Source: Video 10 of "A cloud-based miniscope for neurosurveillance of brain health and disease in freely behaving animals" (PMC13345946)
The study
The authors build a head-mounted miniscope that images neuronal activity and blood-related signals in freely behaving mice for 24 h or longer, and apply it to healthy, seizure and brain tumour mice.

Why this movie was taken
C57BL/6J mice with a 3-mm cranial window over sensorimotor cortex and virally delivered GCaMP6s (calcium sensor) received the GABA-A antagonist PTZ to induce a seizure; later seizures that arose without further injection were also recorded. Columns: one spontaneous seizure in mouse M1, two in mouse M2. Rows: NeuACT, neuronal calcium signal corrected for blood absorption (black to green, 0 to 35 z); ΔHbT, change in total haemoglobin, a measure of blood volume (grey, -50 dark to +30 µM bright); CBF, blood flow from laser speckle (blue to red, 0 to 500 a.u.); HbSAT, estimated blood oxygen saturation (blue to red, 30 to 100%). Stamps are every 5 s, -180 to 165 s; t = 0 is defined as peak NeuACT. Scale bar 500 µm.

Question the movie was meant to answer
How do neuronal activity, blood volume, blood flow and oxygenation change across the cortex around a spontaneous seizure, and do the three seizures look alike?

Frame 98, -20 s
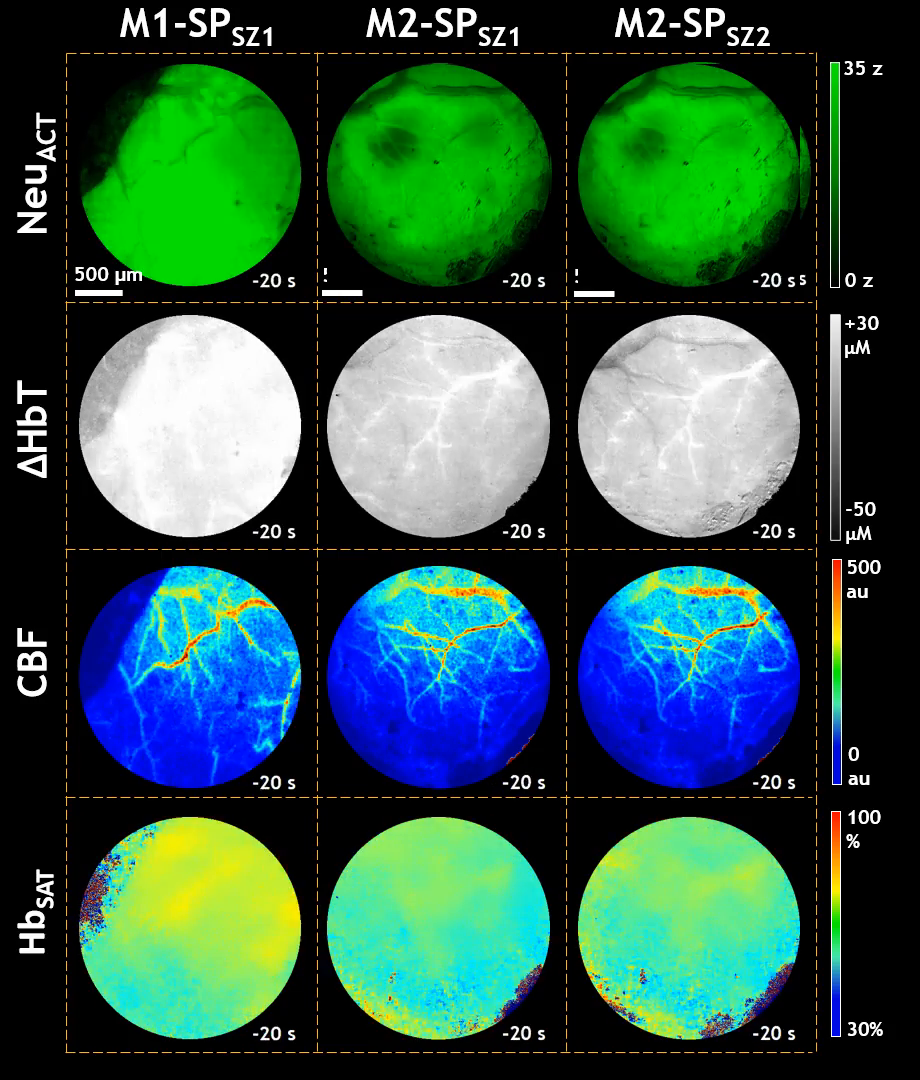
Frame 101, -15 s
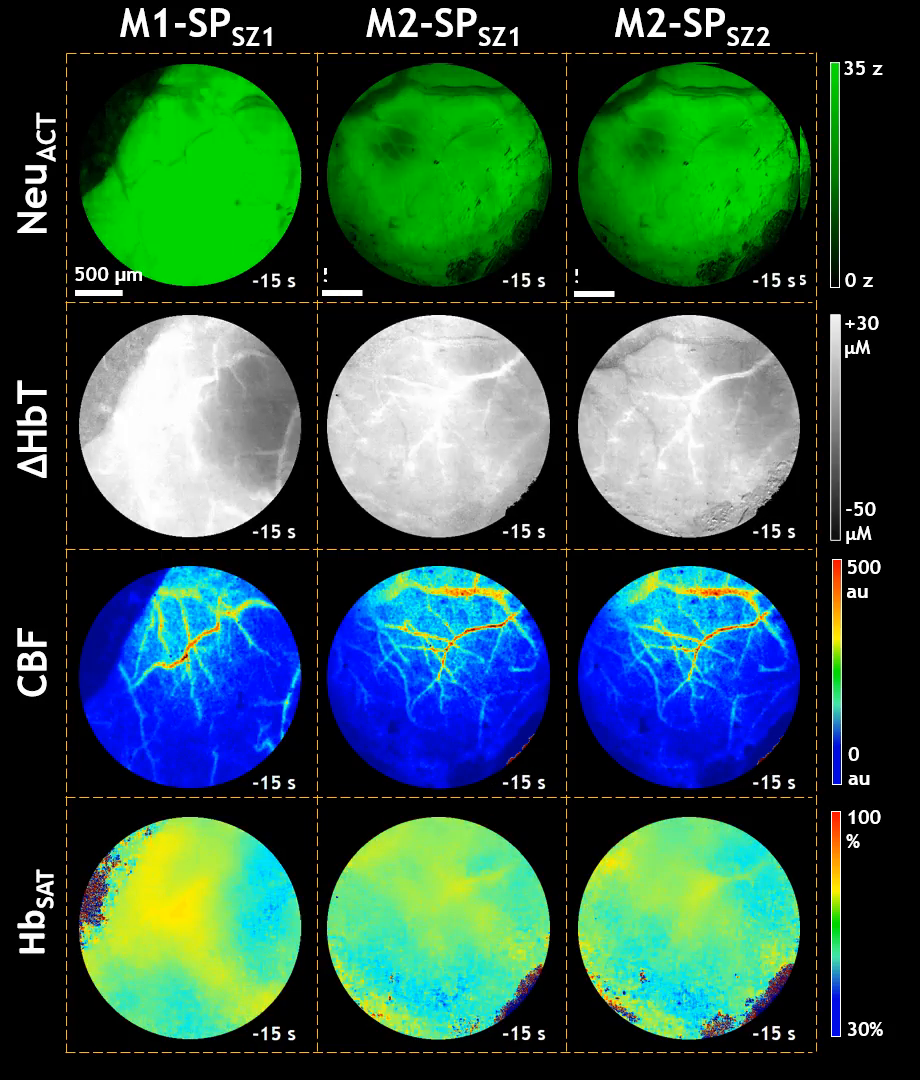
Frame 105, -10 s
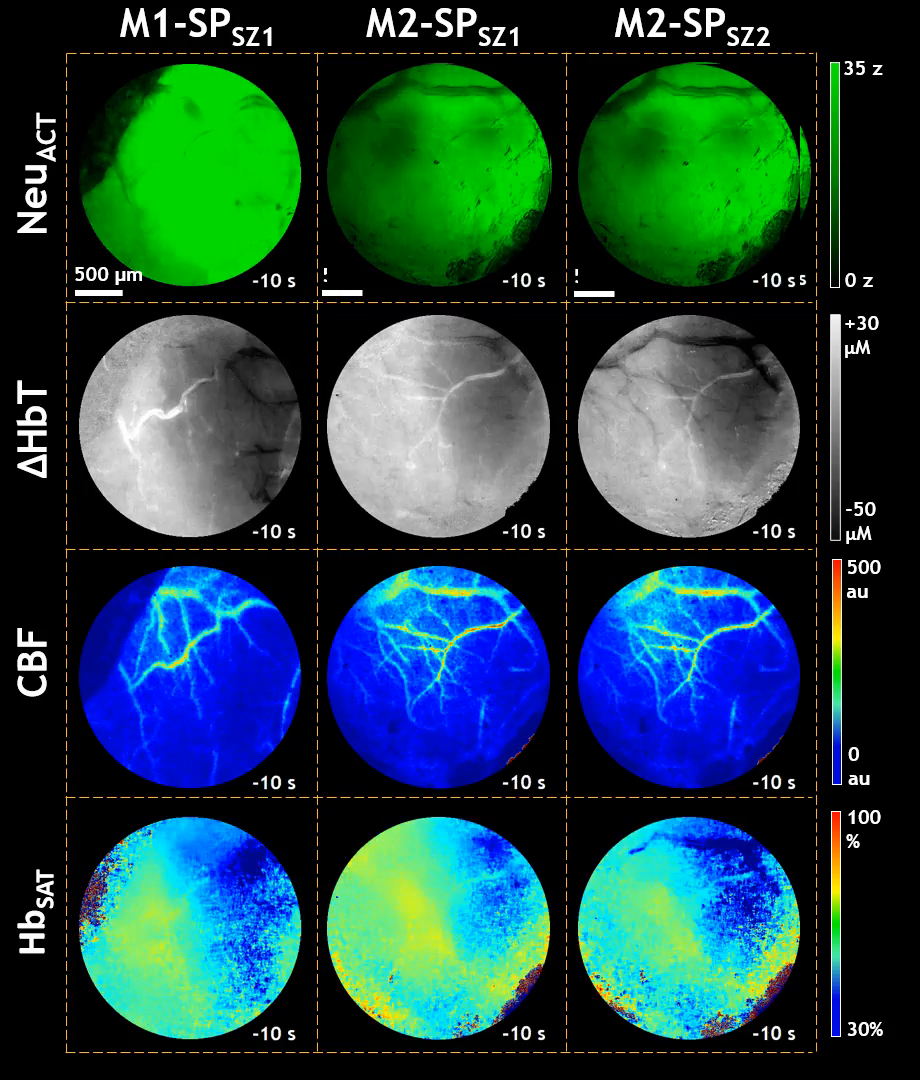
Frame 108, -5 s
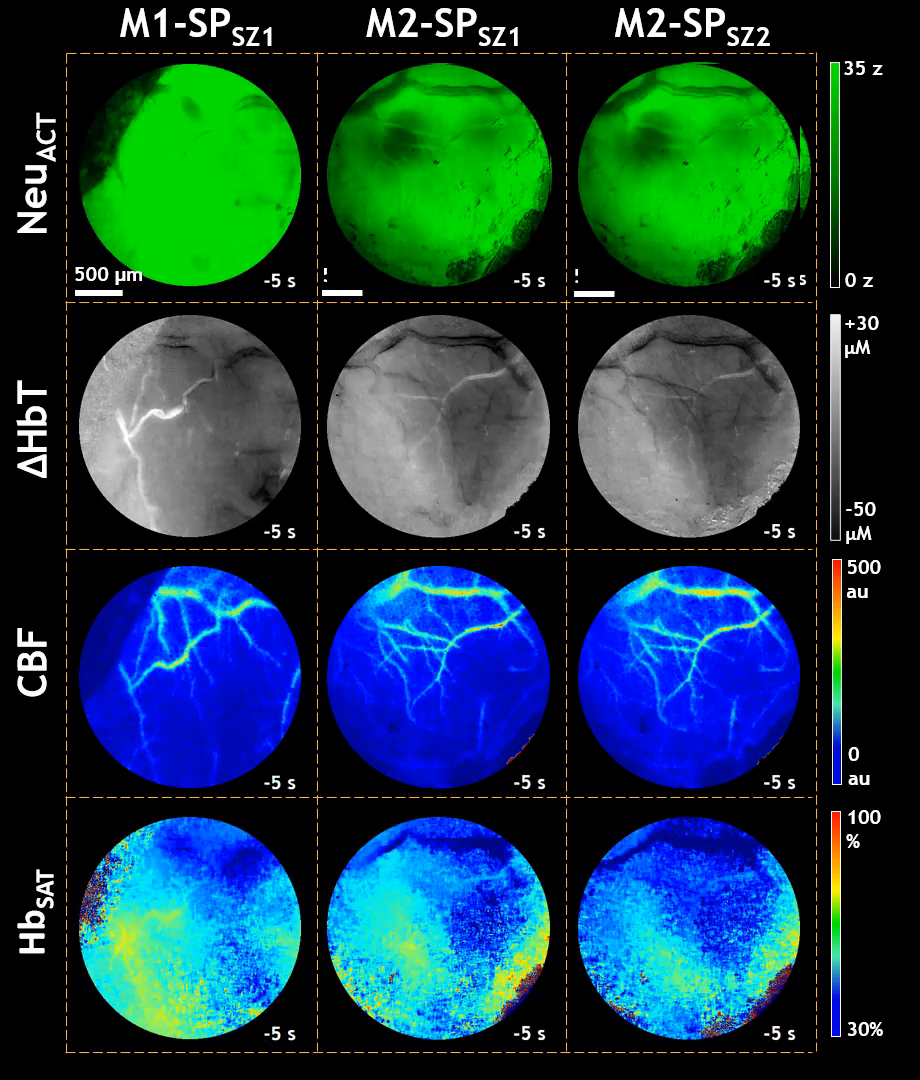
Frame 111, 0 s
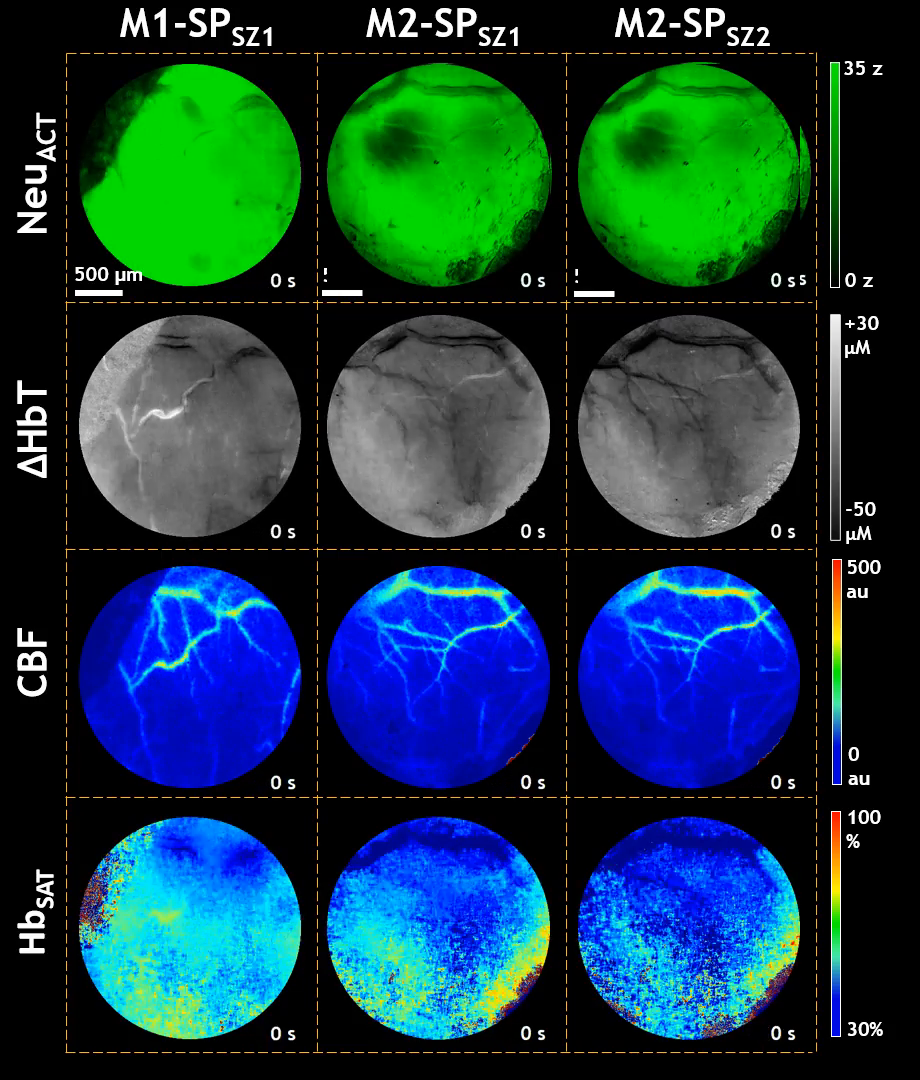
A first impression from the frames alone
Neuronal calcium has two phases: the far side dims at -10 s, then brightens as the blood-loss front arrives. Seen: after field-wide firing at -20 to -15 s, NeuACT on the far side falls at -10 s, strongly in M2's first seizure and only locally in M1, where the rest is at the display limit. It brightens again at -5 to 0 s as blood leaves that tissue. Inference: the defined neuronal peak at t = 0 may belong partly to a second event, such as a calcium wave of spreading depolarization, and not to the peak of seizure firing. If so, aligning seizures to peak NeuACT mixes two states. Incomplete blood correction could create the later brightening, but it explains the dip poorly because the dip comes before the main local blood loss.

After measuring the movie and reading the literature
A second calcium wave crosses cortex during seizures
In three of three later seizures in two mice, and in one of four drug-triggered seizures, calcium rose across the cortical window, dimmed in part of it and rose again around the passage of a blood-loss wave, which looks like a spreading depolarization although no electrical recording was made to test that.

No electrical recording exists for these seizures, so the cause below is inferred. The two calcium phases are measured.

In 4 of 7 seizures, from 3 of 4 mice, calcium rises across the window, falls by a median 7-9 z in part of it, and rises again. These are all three spontaneous seizures and M4's PTZ seizure. In M2's first spontaneous seizure the far strip runs 160, 135, 85, 126, 185 display units from -20 to 0 s while the near strip climbs. The dip lies on the side opposite the first blood loss by a formal test in three seizures (M2 twice, M4). In M1 that test failed, because of a pre-seizure bump and display clipping, and only its far edge shows the dip. The other three PTZ seizures have no such dip; M1 and M2 there show a late far-side rise, M3 little.

A blood-loss front crosses the window in all seven, at roughly 8-11 mm/min in six. In the spontaneous seizures the re-rise follows the order of that front (rho 0.63-0.83). In M4 it does not (rho -0.56), which speaks against one simple wave there.

Left-over blood absorption is the main rival. It does not explain the dip. For the rebound, a residual of about 0.5 z per uM would be enough in M2 and my global limit could not exclude it. Comparisons between places argue against it as the whole cause: near pixels losing over 30 uM barely change, M2's PTZ far side gains 7.5 z for 3.5 uM, and M1's gains 3.1 z while blood volume rises. I did not measure motion.

The best reading is a spreading depolarization launched during the seizure (about 70%). A second burst of firing remains possible. Speeds and lags are rough, because images came about every 5 s and were linearly resampled.

The alignment concern is supported in 3 of 7: the field mean has two peaks in M2's two spontaneous seizures and in M4, with t = 0 in the second. The paper prints the images but describes one rise and fall, and I found no mention of spreading depolarization in its seizure text.

The kind of event is known: a seizure wave followed by a slower terminal calcium wave in a PTZ mouse (PMC10809036), and DC-proven depolarization after PTZ seizures. What is left as new is a probable instance in later seizures of two freely moving mice, with calcium and blood maps together.

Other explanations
1. Incomplete blood correction makes the rebound (about 15% as main cause; a partial contribution is likely). The global test came out against excluding it: a residual of about 0.5 z/uM would remove the mean rebound in M2 (needed median 0.53 and 0.51), and my upper limit is looser (median 0.63). With 0.5 z/uM the median dip falls to 3.0-3.2 z and with 0.63 to about 1.5 z. FOR: correction is simple division by green reflectance. AGAINST: near pixels losing >30 uM from -15 to -5 s change by only 0.03 and -0.004 z/uM (219 and 191 pixels), though a real calcium fall there could mask a residual; M2-PTZ far bin rises 7.5 z with a 3.5 uM fall while its middle loses 56 uM with no rise; M1-PTZ far bin rises 3.1 z while HbT rises 1.1 uM; 33% of 158 rebounding pixels in M4 rise >3 z with <2 uM fall. Uncorrected blood loss brightens, so it does not explain the dip.
2. A second burst of seizure firing without depolarization (about 10%). Not excluded: no EEG.
3. Motion or one corrupt sample (about 5%). I did not measure motion. The dip covers two stamps (-15 and -10 s) in M2 and recurs in the same place in two seizures about 4.5 h apart (dashboard), which argues against it; in M1-SP1 it is a single stamp.
4. Sequential channels linearly resampled to 5 s: limits speed and lag, but does not by itself create two phases.

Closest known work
Nearest: PMC10809036 (opened, selected passages): PTZ seizure in an awake head-fixed mouse, two-photon calcium plus EEG; a seizure wave (421 um/s), then a terminal spreading wave (68 um/s, ~4 mm/min), 'purported cortical spreading depolarization'. Same: model and two calcium phases. Left as new here: later seizures without further injection in freely moving mice, with blood volume, flow and oxygen maps.
PMC13607438 (opened, passages): PTZ seizures trigger DC-recorded SD in cortex and hippocampus, in rats. Differs: electrodes only.
PMC8044138 (opened, passages): focal seizures in mice culminate in SD; it also cites SD after generalized seizures including PTZ. Differs: focal model.
PMC7566700 (opened, passages): sustained arteriole constriction with astrocyte calcium rise after seizures; no travelling wave in the passages read.
PMC8343016 (opened, passages): widefield GCaMP and haemoglobin in 4-AP seizures; a slow monomorphic HbT rise, no second wave in the passages read.
PMC10445687 (abstract only): seizure-SD complexes in Scn1a mice.

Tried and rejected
A dip in every seizure: rejected, 4 of 7.
Far-side position in M1-SP1 by the 15% score: failed, opposite sign, pre-seizure bump and clipping. The same score also flagged 17% of M2-PTZ pixels on the near side at -20 s, before the main rise.
Global limit to exclude the correction artefact: failed; comparison between places and seizures used instead.
Pre-seizure NeuACT-HbT correlation as an artefact test: positive (0.30-0.74), not diagnostic.
Calcium leading blood loss: not claimed, lags are below sampling and M4 is reversed.
Correction to my first report: the near-pixel threshold is 30 uM, not 9 uM, and 'far-side dip' is quantitatively supported in 3, not 4, seizures.
Videos 11 and 6: not usable for this test.

